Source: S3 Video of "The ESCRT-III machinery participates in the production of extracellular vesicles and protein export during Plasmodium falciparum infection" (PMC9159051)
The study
The authors ask whether parasite ESCRT-III-related proteins can reshape membranes. They use purified recombinant proteins and giant unilamellar vesicles (GUVs), cell-free lipid spheres with a composition chosen to mimic the inner leaflet of the red blood cell plasma membrane.

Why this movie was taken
Proteins are delivered inside the vesicle, so they meet the membrane from the lumen. One GUV (POPC:POPS:DSPE-biotin, 79:20:1), filled with protein buffer and held on an avidin-coated coverslip, is injected through a glass micropipette with PfBro1 and PfVps32 (1:2) plus PEG-FITC. Red: DPPE-rhodamine in the membrane. Green: free PEG-FITC, a dye to follow the injection; the proteins themselves are not labelled. The grey channel appears to be transmitted light (not stated). Single-panel confocal time-lapse, 193 frames, accelerated 4.5x. The injection setting was 5 s at 150 hPa. Frame interval and scale are not given, and no clock is printed. A separate movie shows a PEG-FITC-only control.

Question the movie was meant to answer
Does the vesicle membrane change after the two proteins are put inside it, and if so how, where and when?

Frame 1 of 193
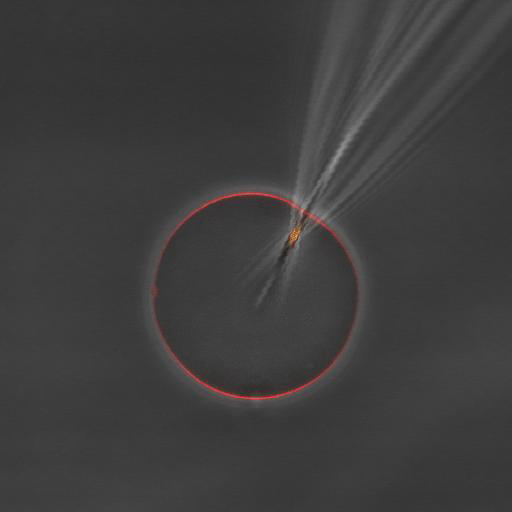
The GUV is a cell-free stand-in for the red cell plasma membrane: a closed, fluid bilayer whose POPS gives it negative charge, anchored to the coverslip by biotin-avidin. Its lumen takes the place of the host cytosol. In other systems, Bro1-family proteins recruit or activate Vps32/Snf7-type ESCRT-III subunits, which polymerise on membranes and typically bend them away from the cytosol. If PfBro1 and PfVps32 work this way on the luminal leaflet, buds should point outward, the direction needed to shed vesicles from an infected cell. The injection tests this.

For now the membrane is at rest, probably before delivery. DPPE-rhodamine traces one smooth, nearly circular contour, as expected for an intact bilayer under some tension, with no obvious buds or tubules. One small lipid-rich spot on the side away from the pipette is already there, so it cannot be credited to the injection. The weaker label along the flanks is probably polarisation-dependent excitation, not lipid domains.

The pipette tip appears to lie inside the contour, with signal confined to it, while the lumen lacks PEG-FITC. The tip may still be pushing against an unbroken bilayer; dye filling the lumen would show delivery, though not where the unlabelled proteins bind.

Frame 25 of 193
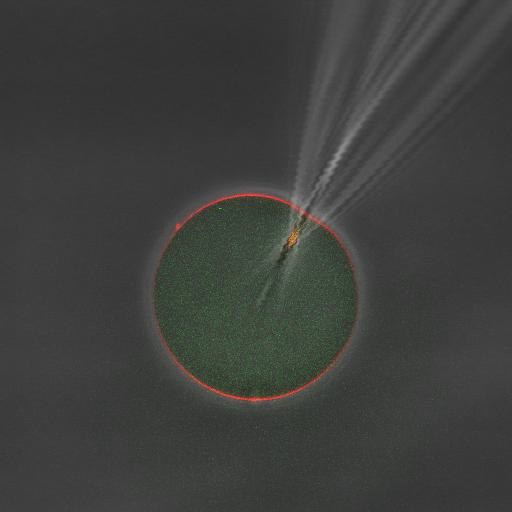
The vesicle lumen is now loaded, so the tip does open into it and is not merely pressing on an unbroken bilayer. PEG-FITC first appears as a faint haze ahead of the tip, becomes a plume toward the far wall, then evens out through the lumen by flow and diffusion. PfBro1 and PfVps32, injected with it, have probably reached the luminal leaflet, though neither is visible.

Some dye also appears outside almost as soon as it appears inside, but only beyond the far wall; none is seen where the pipette enters. A brief pore in the wall facing the jet, or dye escaping above or below this plane, fits that better than a leak around the glass. The outside dye then thins while the lumen keeps its signal, so the bilayer still holds a barrier.

The membrane keeps its size and round outline, so no general remodelling has started. Two lipid-rich spots touch its outer side in these frames: a faint one on the wall facing the jet, and a brighter one that appears at the end on the flank away from the pipette. Either could be a first outward bud, but the earlier spot vanished before dye entered, so mobile lipid debris passing through the focal plane is equally possible.

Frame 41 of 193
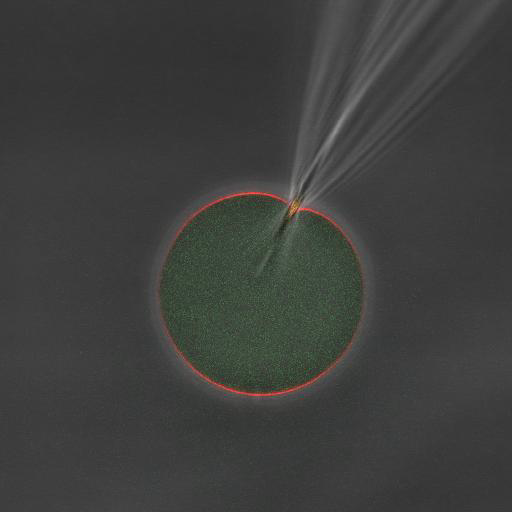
The membrane is responding to glass here, not yet clearly to protein. The pipette stays still for most of the interval, then starts back abruptly and slows, so its tip now sits at the contour. The bilayer next to it, already flattened, folds into a sharp inward notch. Because the tip is moving outward, pulling alone would not make an inward fold; more likely the glass still indents the bilayer, and that dent comes into this plane as the pipette is drawn back. The whole vesicle also shifts slightly with the tip, so lipid probably adheres to the glass as well. This deformation is confined to the pipette and points inward, opposite to the predicted budding.

The lumen keeps its even PEG-FITC signal while the outside haze fades, so no large leak has opened even though the tip is at the membrane. The co-injected proteins are probably retained too.

The lipid-rich spot on the far flank stays for about ten frames and disappears just before the pipette moves, so the glass did not dislodge it. It could have been shed or have moved out of focus; one transient spot is weak evidence for ESCRT-driven budding. Elsewhere the bilayer remains smooth and round.

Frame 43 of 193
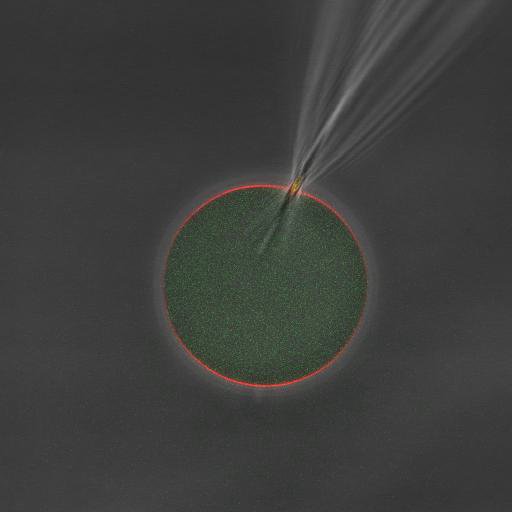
The bilayer springs back to a near circle as the glass retreats. Over these frames the inward notch becomes shallower and then vanishes, while the tip moves outward and stays at the contour. This quick recovery is what tension would do in a fluid membrane once an indentation is no longer held in, and it suggests no rigid protein coat is fixing the shape there.

The whole vesicle also moves toward the retreating pipette, by about 4% of its diameter in two frames, so the membrane probably still sticks to the glass and is towed, with the biotin-avidin anchors giving enough slack to allow this.

The vesicle keeps its diameter and its luminal PEG-FITC, with no plume at the tip, so the bilayer is sealed or nearly sealed around the glass. PfBro1 and PfVps32 are probably still inside, but no outward buds or luminal vesicles are visible yet.

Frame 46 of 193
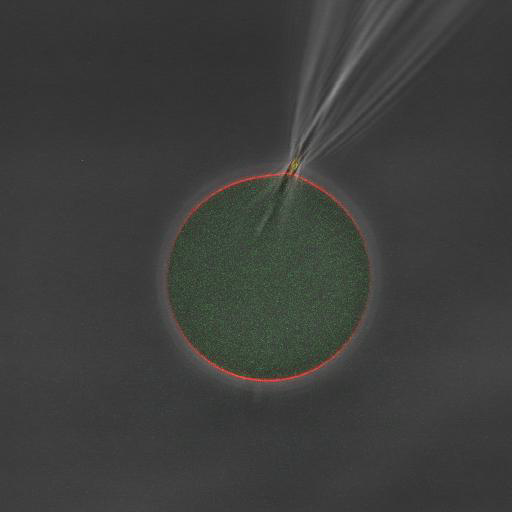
The bilayer is now being pulled outward by the glass, reversing the earlier indentation. As the pipette makes one quick retreat and then almost stops, its dye-filled tip passes just outside the contour, and the membrane beneath it rises into a shallow peak with straightened shoulders. The far wall lags and then creeps after it, so the vesicle is slightly drawn out toward the pipette before shifting as a whole. This supports lipid adhesion to the glass, with drag and probably the biotin-avidin anchors resisting the pull. The mixed signal at the tip adds little to that case: it has been there since before the injection, so it may be PEG-FITC light spilling into the rhodamine channel and not lipid stuck there.

This peak points the way ESCRT-III budding is predicted to, but it sits only at the pipette and moves with it, so it is mechanical, not evidence for PfBro1-PfVps32 activity.

The lumen keeps its PEG-FITC and no plume escapes, so the membrane still holds a seal around or beneath the tip. Away from the glass it remains smooth, without buds.

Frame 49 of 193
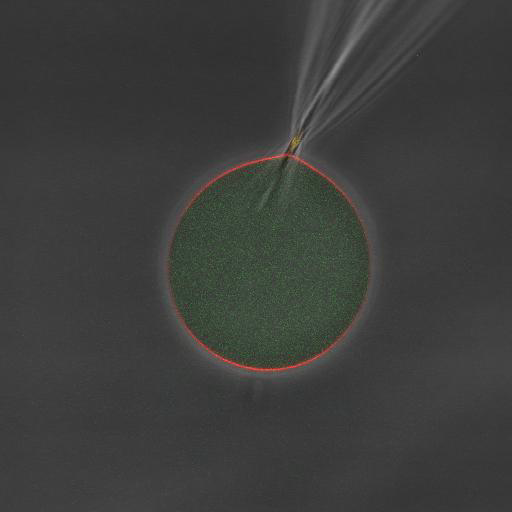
The pulled bilayer is still yielding to the glass. As the pipette retreats steadily, the shallow peak beneath it sharpens into a blunt cone with nearly straight flanks. The far wall follows only about half as far, so the vesicle lengthens slightly along the pull while its width barely changes. A sealed vesicle can do this if it has a little spare membrane, probably from smoothed thermal undulations or a shape change outside this plane, since lipid bilayers stretch only a few percent before they rupture.

By the end, the tip draws ahead of the cone's apex and the gap widens, yet the apex still points to it. A thin lipid tether too faint to resolve probably links them; in other GUVs, a point pull makes such a cone before or alongside a tube.

The lumen keeps its PEG-FITC and none visibly escapes, so the bilayer remains a barrier. No buds appear away from the pipette, so PfBro1-PfVps32 remodelling is still not evident.

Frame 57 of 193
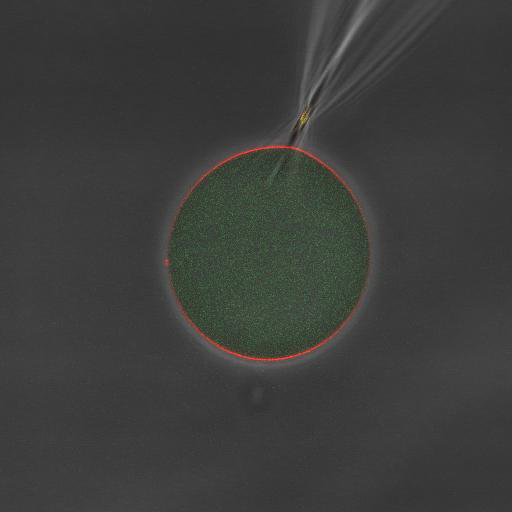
The membrane is losing its point deformation. While the pipette nearly pauses, the cone holds its shape, so a steady pull balances membrane tension. When the pipette retreats quickly, the apex rounds off to a near circle, as a fluid bilayer does once local force on it drops. Yet the whole vesicle, far wall included, moves toward the glass instead of recoiling, so some pull probably remains, perhaps through an unresolved tether or contact above this plane, while the biotin-avidin anchors give or slip. The apex may also partly have left the focal plane.

A lipid-rich spot appears on the outer side of one flank, brightens, then dims. It faces the predicted budding direction and lies away from the pipette, but its flicker also fits a small lipid particle passing through focus while the vesicle shifts. Repeated outside spots make budding by PfBro1-PfVps32 worth watching for, not established.

PEG-FITC stays inside, so the bilayer remains a barrier through the pull.

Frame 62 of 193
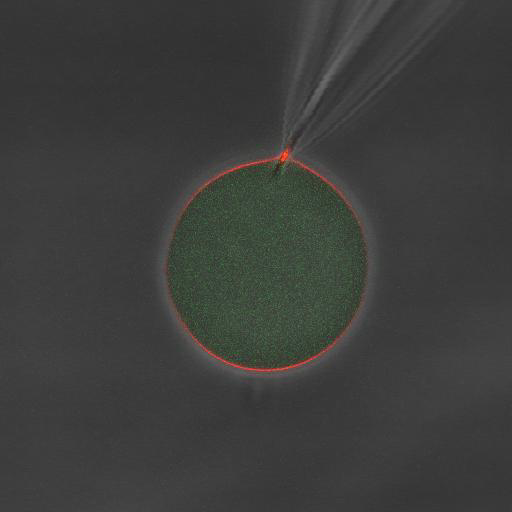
The membrane is still attached to the glass. The pipette tip comes back toward the vesicle, and the vesicle slides back the way it had been towed, by about 6% of its diameter. This fits a pull being relaxed while drag and the biotin-avidin anchors draw the vesicle home. Even so, the bilayer at the tip sharpens again into a shallow peak joined to a bright, rhodamine-rich patch, which suggests vesicle lipid stuck on the glass there. A tip that only pushed should have dented the membrane. The shaft also blurs, so the pipette is probably being raised as well, bringing its lipid-covered end and the point of attachment into the optical section.

The vesicle is longest just as the pipette turns round and shortens by about 3% as the tip returns, consistent with a fluid membrane yielding to a local pull and relaxing when it eases.

The lipid-rich spot on the flank fades within a few frames and leaves no bud, which weakens it as evidence for PfBro1-PfVps32 activity. The lumen keeps its PEG-FITC, so the bilayer is holding, and away from the glass it remains smooth.

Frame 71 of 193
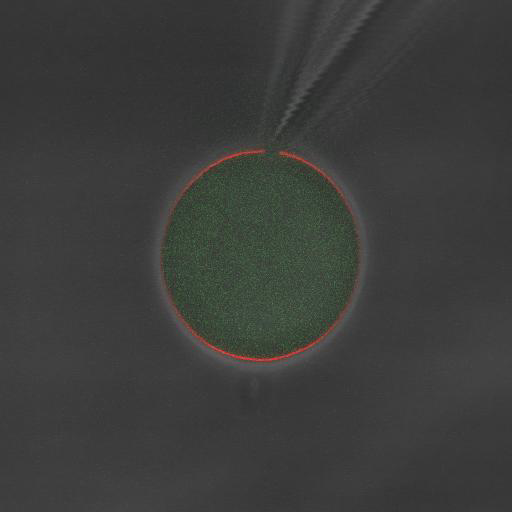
The glass now pushes the membrane in and then draws it out again. As the tip moves further toward the vesicle, the outward peak flattens and becomes a shallow notch, while the far wall barely moves. The notch then opens out, and the whole vesicle follows the retreating glass, ending slightly elongated along the pull with its width almost unchanged. Such rapid reversal fits a fluid bilayer still held to the tip, with no sign of a rigid protein coat.

The rhodamine-rich patch disappears, and a break appears in the membrane label where the pipette crosses it. Over the same frames a faint PEG-FITC haze builds up outside, around the tip and nowhere else. The lumen dims by only a few percent, so this is not a wide open hole; the bilayer is probably sealed mostly around glass that displaces or shadows its label, with a slow leak at its edge. Dye seeping from the pipette itself, or its out-of-focus glow, could also make the haze. PfBro1 and PfVps32 are therefore probably largely retained. Elsewhere the contour is smooth, with no buds attributable to PfBro1-PfVps32.

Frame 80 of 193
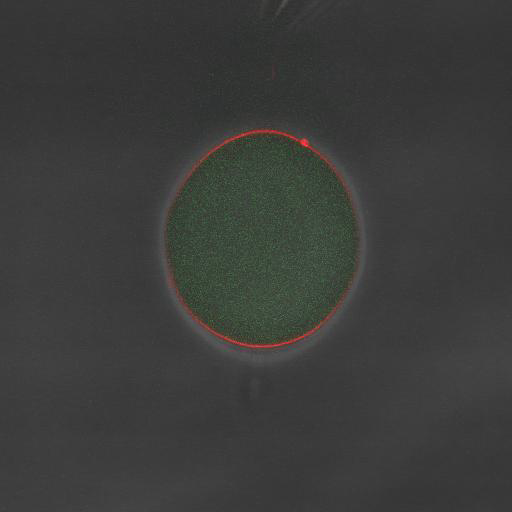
The membrane is letting go of the glass and closing behind it. As the pipette retreats, the bilayer is drawn into a cone and the break in its label narrows. The apex then runs into a short rhodamine-labelled stalk, which separates from the apex in this plane, leaving a faint thread between vesicle and tip as the pipette accelerates away. This is probably a lipid tether crossing the focal plane. The contour is continuous at the end, so any hole has probably resealed.

That seal was not perfect: the PEG-FITC haze outside the withdrawal site persists, and the lumen dims by about 5%, whereas it had been steady for tens of frames before the break. Some contents, probably including a little protein, may have escaped, but most remain.

The apex rounds off, yet the vesicle is stretched along the pull and about 3% narrower, so a weak pull or slow relaxation persists.

Two lipid-rich spots appear on the outer side. One is faint and comes and goes on a flank well away from the glass. The other is bright and appears abruptly on the shoulder near the withdrawal site. Either could be a PfBro1-PfVps32 bud, but collapsed tether lipid, for the second, or debris entering focus fits too.

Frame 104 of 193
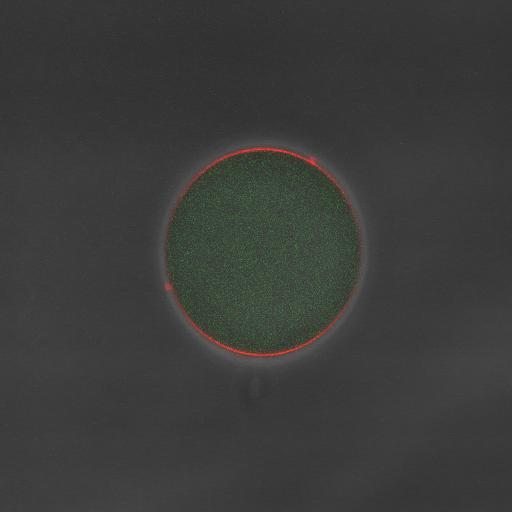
The vesicle is now free of the glass and recoils. The faint lipid thread stays in view for the first few frames and is then lost, while the membrane shortens along the former pull and slides back from the withdrawal side, quickly at first. This favours a lingering tether that has let go, and biotin-avidin attachments that gave elastically rather than only slipping. The vesicle settles into a steady, slightly oval outline and does not regain its width before the pull, remaining about 5% narrower. It has probably lost some volume, which would leave slack membrane for budding, though a changed focal plane could contribute.

The outside PEG-FITC haze clears within about ten frames while the lumen keeps its even signal. Any leak has therefore stopped, and PfBro1 and PfVps32 probably remain inside.

Lipid-rich structures now persist on the outer side. The shoulder spot vanishes briefly, then returns close by, probably moving through the focal plane. The faint body on the opposite flank brightens abruptly and stays with only slight drift, and a blur on the wall opposite the pipette begins to slide along the contour. Their positions make tether collapse a poorer explanation and fit outward budding from the luminal leaflet. No neck or PEG-FITC-filled bud is resolved, so attached lipid debris remains possible.

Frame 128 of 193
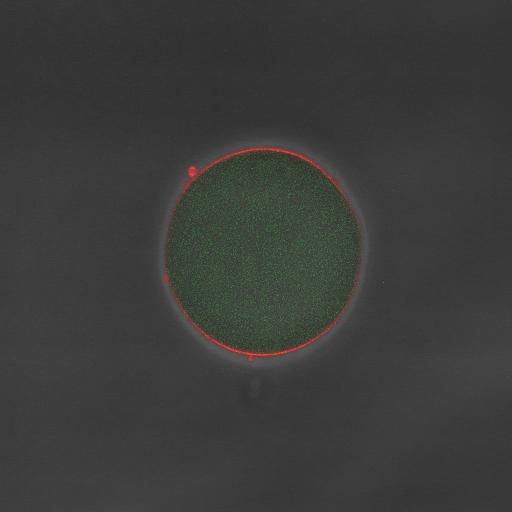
The membrane now carries lipid-rich structures at several separate sites, all on its outer face. The two earlier ones stay near the contour, sliding slowly along it and flickering. Two more become bright: one on the wall opposite the pipette, and one on the other shoulder of the withdrawal site, about 45 degrees round the rim. Four are visible at once before both earlier ones dim. The shoulder structure brightens over a few frames into a rounded bead just outside the bilayer, about 5% of the parent's diameter, which suggests a small bud on an unresolved neck, or a vesicle already released but still close by.

Sites as far round as the opposite wall, facing outward with none in the lumen, fit PfBro1 recruiting PfVps32 to the luminal leaflet and driving budding there. Their brightening does not time that budding, however. The body on the opposite wall had already been a faint blur sliding toward this place, so it moved into focus instead of forming here, and the bead may have done the same. PEG-FITC inside them is not resolved.

The parent keeps its size and dye over these frames. A bead this small needs well under one percent of its membrane, so budding need not shrink it visibly or break its barrier.

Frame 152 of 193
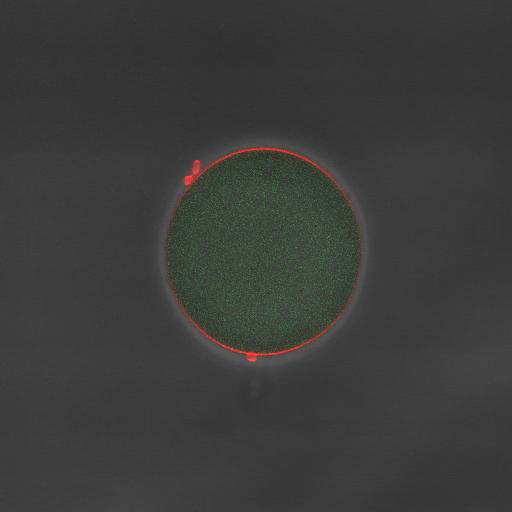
The membrane is building up lipid-rich bodies at a few outward sites in this plane, as would be expected if PfBro1 and PfVps32 keep working on the luminal leaflet. Beside the shoulder bead a second body fades in and brightens, and the first then lengthens into what looks like a short chain. For several frames the first bead has two bright caps around a dimmer centre. This suggests a small hollow vesicle with the parent's orientation-dependent labelling, so a solid lipid lump is less likely.

The spot on the wall opposite the former pipette disappears, returns and quickly becomes a broad body against the bilayer, while the spot on the flank between them is lost. Such switching could still be movement through focus. The shoulder bead, however, stays close to the membrane instead of diffusing away, so a neck or adhesion probably holds it; neither a neck nor scission is resolved.

The parent stays slightly oval, with its size unchanged and its luminal PEG-FITC nearly so. Remodelling is therefore local and leaves the barrier intact.

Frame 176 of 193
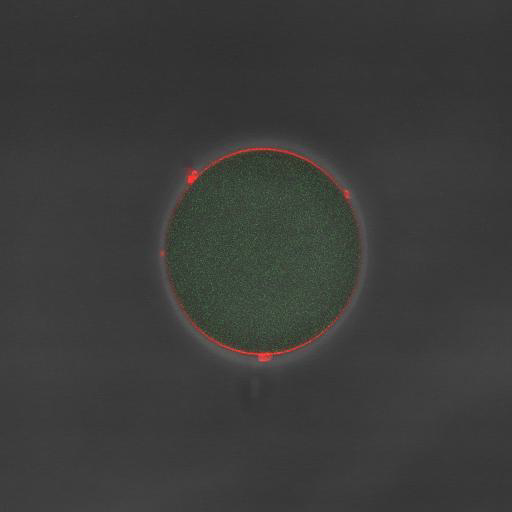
The membrane keeps its lipid-rich bodies, still on its outer face and still mobile. The short chain on the shoulder quickly folds into a compact cluster against the bilayer, then keeps changing shape and dims toward the end without leaving. That mobility suggests several small vesicles held together by flexible necks or adhesion, and argues against a stiff protein-coated tubule.

The broad body on the opposite wall stays in contact with the membrane while sliding a short way along it, as a neck in a fluid bilayer could. Late on, a small spot appears on each side of the vesicle, both outside. Each lies roughly where slow drift would have carried one of the two small bodies lost from this plane earlier, so these are as likely to be old bodies returning to focus as new buds. Four sites were also visible at once before, so growth in number is not shown. Persistence away from the puncture still fits PfBro1-PfVps32 acting from the lumen.

The parent's size holds and its luminal PEG-FITC falls only slightly. No scission is resolved, and a dye-only comparison is needed to credit the proteins.

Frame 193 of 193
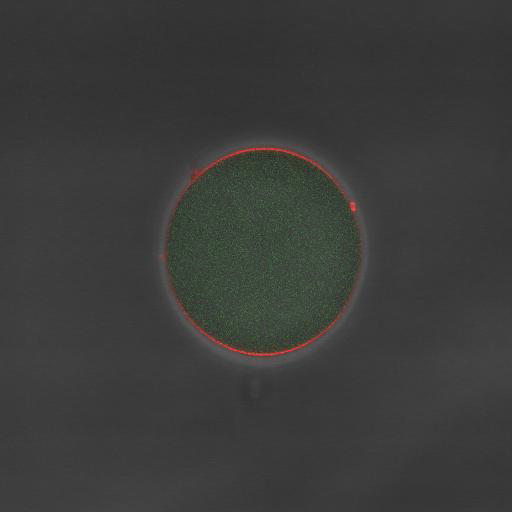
The membrane's outward bodies are still moving, and fewer now lie in this plane. The broad body on the wall opposite the former pipette slides a little along the rim and is gone within about eight frames. The shoulder cluster becomes more compact, then fades almost completely over the last few frames. Scission could release such bodies, but none is seen moving away from the membrane, so sliding around the curved bilayer out of focus is at least as likely.

One small body persists, brightens and lengthens slightly as it drifts along the contour, probably held by a neck or adhesion. Another flickers on the opposite side.

The lumen stays free of lipid bodies, and the parent keeps its size and PEG-FITC over these frames. Overall, the movie shows local, outward-facing structures recurring after injection without general collapse and with no more than a small loss of dye. This fits PfBro1-PfVps32 budding from the luminal leaflet, but membrane continuity and scission remain unresolved, and comparison with the dye-only control is needed to credit the proteins.

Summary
The GUV is a cell-free model of the red cell plasma membrane: a charged, fluid bilayer whose lumen represents the host cytosol. At frame 1 it was smooth and nearly circular, with one lipid-rich spot already present. By frame 25 PEG-FITC filled the lumen, so unlabelled PfBro1 and PfVps32 had probably arrived too. During frames 25-80 the membrane mainly answered to glass: it notched inward, was drawn into a cone, released with a thin thread and closed again. A faint dye haze formed outside the tip from about frame 64 and cleared by frame 90, while the lumen dimmed by about 10%. By frame 104 the vesicle had recoiled, and lipid-rich bodies sat on its outer face. Four were visible together by frames 121-125, and by frame 152 one shoulder bead had become a short chain. By frame 176 this had folded into a cluster, which had nearly faded at 193, while a small body on one side persisted. The lumen stayed dye-filled and free of lipid bodies. ESCRT-III assembly on the luminal leaflet, bending membrane outward, would explain this, but was not itself seen.

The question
Largely answered for what and where, only partly for when and why. The membrane does change after injection: small, outward-facing bodies appear at scattered sites, as far round as the wall opposite the puncture, faintly from about frame 73 and clearly at frames 90-193. The inward notch and outward cone of frames 41-80 are mechanical. In the dye-only movie (S2), the vesicle shows no persistent outer body after withdrawal; the one lipid fragment there lay beside the pipette and was gone once it was withdrawn. That supports the proteins as the cause, but it is one vesicle, filmed for fewer frames and held by glass differently. In S1, PfBro1 with PfVps60 added outside gave inward, connected buds, so with that related pair too the buds point away from the protein side. The movie does not show protein binding, a neck, PEG-FITC inside a body, or scission. Bodies drifted in and out of focus, the late ones may be earlier ones returning, and similar spots were seen before delivery (frame 1) and at frames 18-35 and 51-59. Drifting lipid is therefore not excluded, and the onset of budding cannot be timed.

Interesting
1. The vesicle ends about 5% narrower across the pull axis with similar length, a cross-section about 4% smaller, and the narrowing comes mostly after about frame 69, while dye haze is outside. Slack from lost volume could have permitted budding: with amoeba ESCRT-III proteins, buds were seen after slight deflation of under 5% (PMC9800321), and high tension suppresses yeast ESCRT-III budding (PMC6503128). A focus change is possible. Low to moderate confidence. Test: 3D volume and area, and the same deflation without protein.

2. Bodies slide along the membrane and cluster without visibly leaving. Necks may stay open because a scission partner is absent: amoeba Vps32 buds stayed attached until Vps24 was added, without ATP (PMC9800321). Adhesion could do the same. Moderate confidence in retention, low in the cause. Test: bleach rhodamine in one body and watch for refilling from the parent, then add PfVps24-type subunits, or Vps4 with ATP.

3. The bilayer sticks to glass, forms a probable tether, leaks a little and reseals. ESCRT-III repairs membranes in cells, but pure lipid reseals too, as the dye-only vesicle suggests by keeping its outline and an enclosed dye signal after withdrawal. I think lipid alone is likely. Test: compare leakage after identical punctures with and without each protein.

